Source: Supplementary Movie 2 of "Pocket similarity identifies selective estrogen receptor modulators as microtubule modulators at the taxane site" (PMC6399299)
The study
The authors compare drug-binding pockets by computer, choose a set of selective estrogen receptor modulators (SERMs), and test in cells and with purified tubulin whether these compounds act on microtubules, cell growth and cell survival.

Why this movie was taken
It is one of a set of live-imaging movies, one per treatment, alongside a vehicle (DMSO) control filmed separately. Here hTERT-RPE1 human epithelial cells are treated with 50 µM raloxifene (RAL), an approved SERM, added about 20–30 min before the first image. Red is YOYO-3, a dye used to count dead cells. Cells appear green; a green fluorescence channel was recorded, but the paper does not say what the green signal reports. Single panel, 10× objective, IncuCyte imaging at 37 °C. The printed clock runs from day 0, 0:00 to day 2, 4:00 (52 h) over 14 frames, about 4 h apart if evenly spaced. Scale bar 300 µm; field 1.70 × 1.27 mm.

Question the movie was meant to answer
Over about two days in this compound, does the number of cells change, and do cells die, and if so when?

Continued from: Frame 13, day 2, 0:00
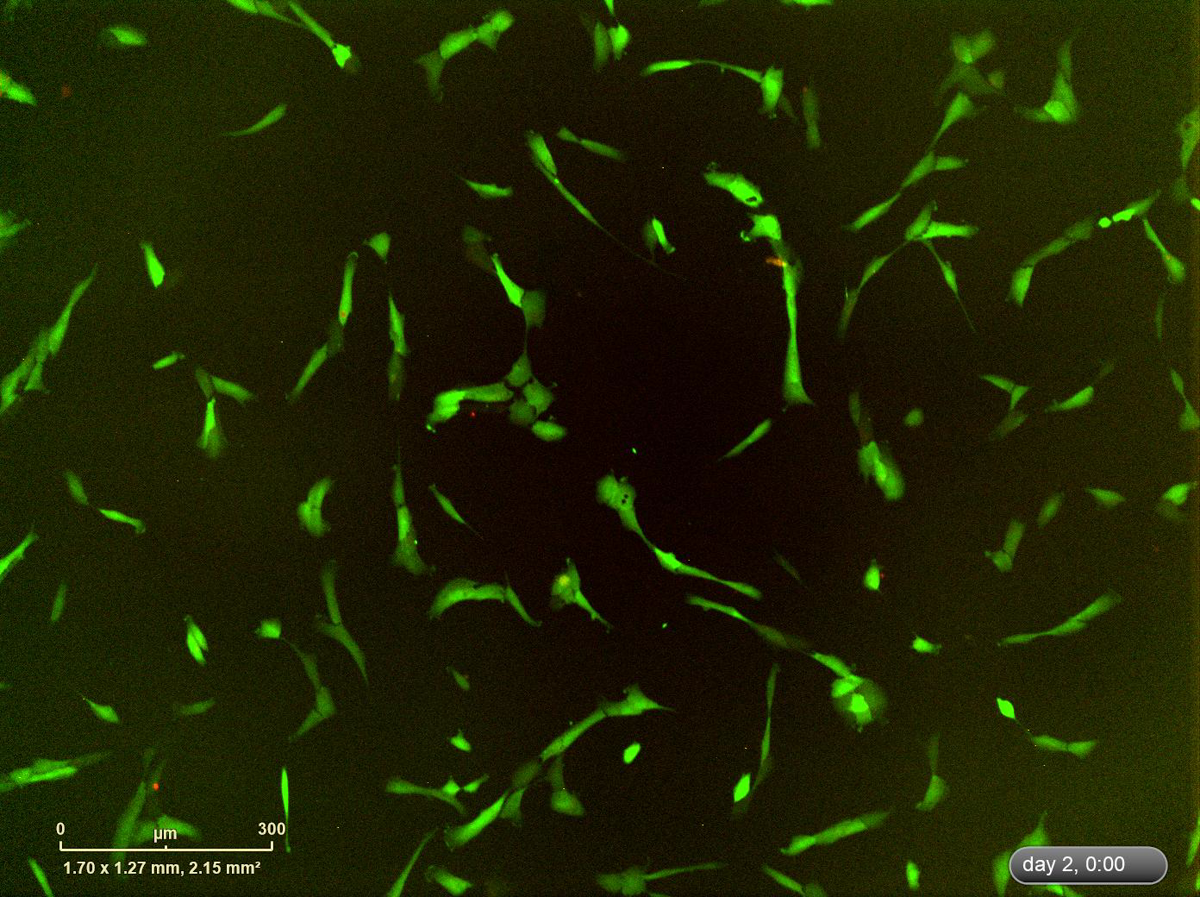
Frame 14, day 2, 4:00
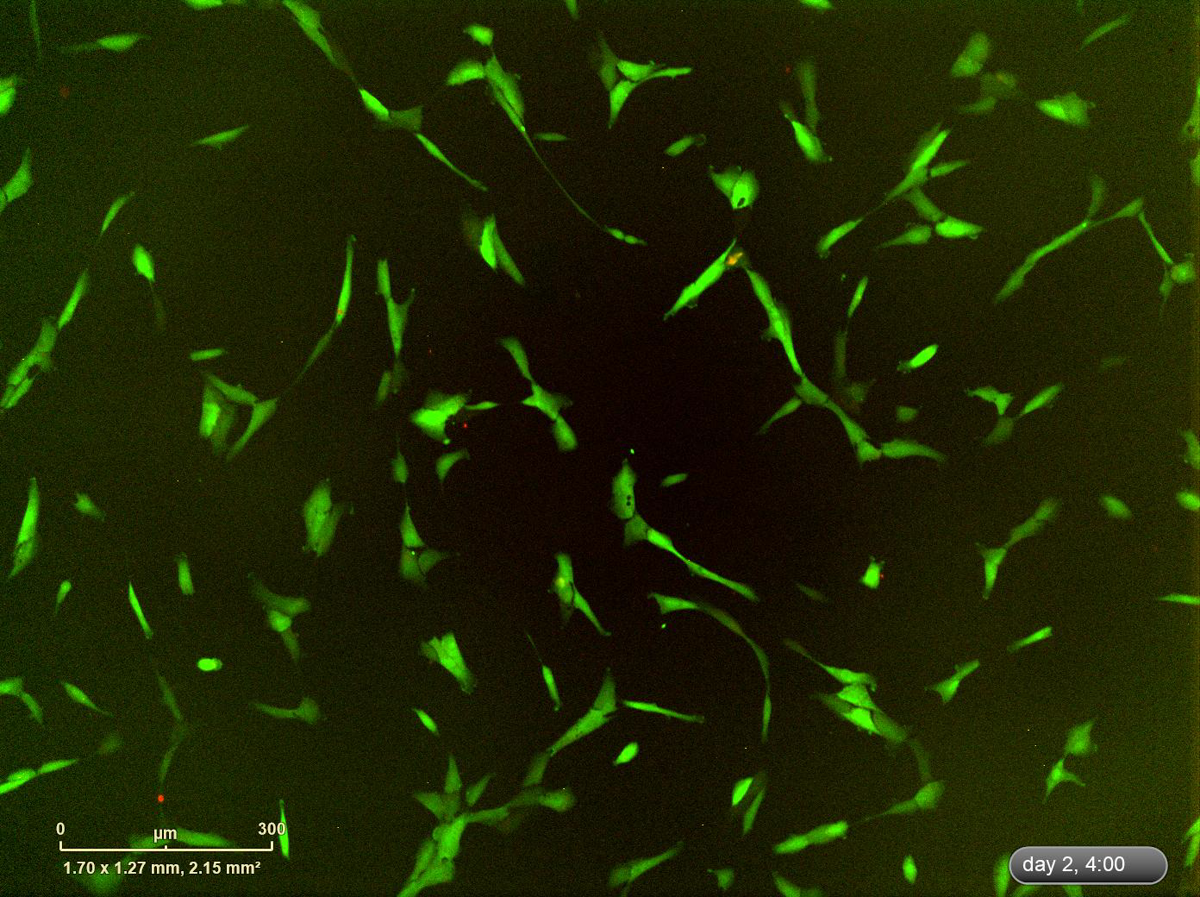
The cells end the recording, 52 hours into raloxifene, still mostly alive, adherent and motile. The strand carrying YOYO-3-positive remains links with neighbours into a chain about 400 µm long, and those remains now sit where a separate spindle cell meets it. The central patch has broken up, leaving a short string of cells. Such rapid rearrangement needs working adhesion and contractility, though it cannot exclude partial microtubule disturbance.

Cell number shows no clear step up. One compact, bright, perhaps two-lobed body may be dividing, but it lies only about 35 µm from where the side-by-side pair sat at 0:00, so it could be that pair drawn together. Rounded cells do not accumulate. Overall, proliferation looks restrained without sustained mitotic arrest or mass death. Vehicle-treated cells filmed separately increase about fourfold over the same 52 hours, so raloxifene is the likely cause of that restraint, with only one field of each to compare.

The small compact YOYO-3 body shifts about 18 µm beside a thin cell with little change in signal. It has been followed on or beside living cells since the first day, so this is carried debris rather than fresh membrane failure. The paired holes and single large cavity persist in living cells, so these compartments remain tolerated.

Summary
HTERT-RPE1 cells spread, polarise, crawl and divide using actin, adhesions and microtubules; YOYO-3 lights up a cell's DNA only once its membrane fails. At 0:00, after 20–30 minutes in 50 µM raloxifene, roughly a hundred cells are sparse, and many are compact and ragged, whereas vehicle-treated cells at that time are already elongated. By 8:00–16:00 many have become spindle-shaped or lobed, so the start probably reflects a brief drug-linked contraction that the cells recover from, though plating differences remain possible. From day 1, 0:00 to day 2, 4:00 they keep moving, extending thin tails and exchanging partners in groups; the central patch flattens by day 1, 20:02 and breaks up by day 2, 4:00. Total microtubule collapse is therefore unlikely, although partial disturbance would not show. Occasional rounded cells suggest some division, but they never accumulate and become rarer than in vehicle, which argues for slowing in interphase rather than sustained mitotic arrest. Cell number rises about 1.7-fold in the first day and then stays level, while each cell comes to cover more area. YOYO-3 marks only scattered bodies, several apparently carried by living cells.

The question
With the vehicle movie beside it, this movie answers most of the question. Cell number rises about 1.5-fold by 16:00 and 1.7-fold by day 1, 0:00, then shows no clear step up through day 1, 8:00, day 1, 20:02 and day 2, 4:00. Vehicle-treated cells grow at least about fourfold over the same 52 h and are still increasing at the end, so raloxifene probably restrains growth, mildly in the first 16 h and almost completely after the first day. Overlapping groups and traffic across the edges blur the counts, and there is one field per treatment. A few cells die: a positive body exists at 0:00, another appears by 4:00, a small one by 12:00, and a few faint, uncertain ones later. There is no wave of death through 52 h, although the same dye reports mass death in the companion lasofoxifene movie, so the assay could have shown it. Detached dead cells could still be missed.

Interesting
YOYO-3-positive remains travel with living cells, one from 4:00 to the end, another small body from day 0, 20:00, and a weak spot inside a spindle cell that moves about 180 µm between day 1, 0:00 and 8:00. RPE1 cells can engulf dead cells (PMC10356898), so this may be engulfment, which would also complicate death counts. Positive bodies accompany vehicle-treated cells too, so it need not be a drug effect. I am moderately sure; surface sticking could look similar, and most carried material fades only slightly, so digestion is not clearly shown. Confocal sections with membrane and lysosome markers, and blocking the receptor MERTK, would test it.

Dark cavities persist in a few living cells, including paired holes and one large cavity still present at day 2, 4:00. They could be swollen lysosomes, phagosomes or macropinosomes, and a cavity with weak YOYO-3 signal at 12:00 favours phagosomes for some. I am confident they are tolerated, but unsure what they are or whether the drug causes them. LAMP1 and dextran labelling across doses and in DMSO would help.

Cell number stalls after the first day while cells keep enlarging or spreading. A G1 or G2 delay, early senescence or a metabolic brake are possible, and partial microtubule disturbance could contribute; my confidence in any one is low. A cell-cycle reporter, EdU labelling and tubulin imaging, followed by drug washout, would separate them. End-to-end chains up to about 400 µm also form here, but vehicle-treated cells make chains too, so these may be normal behaviour.

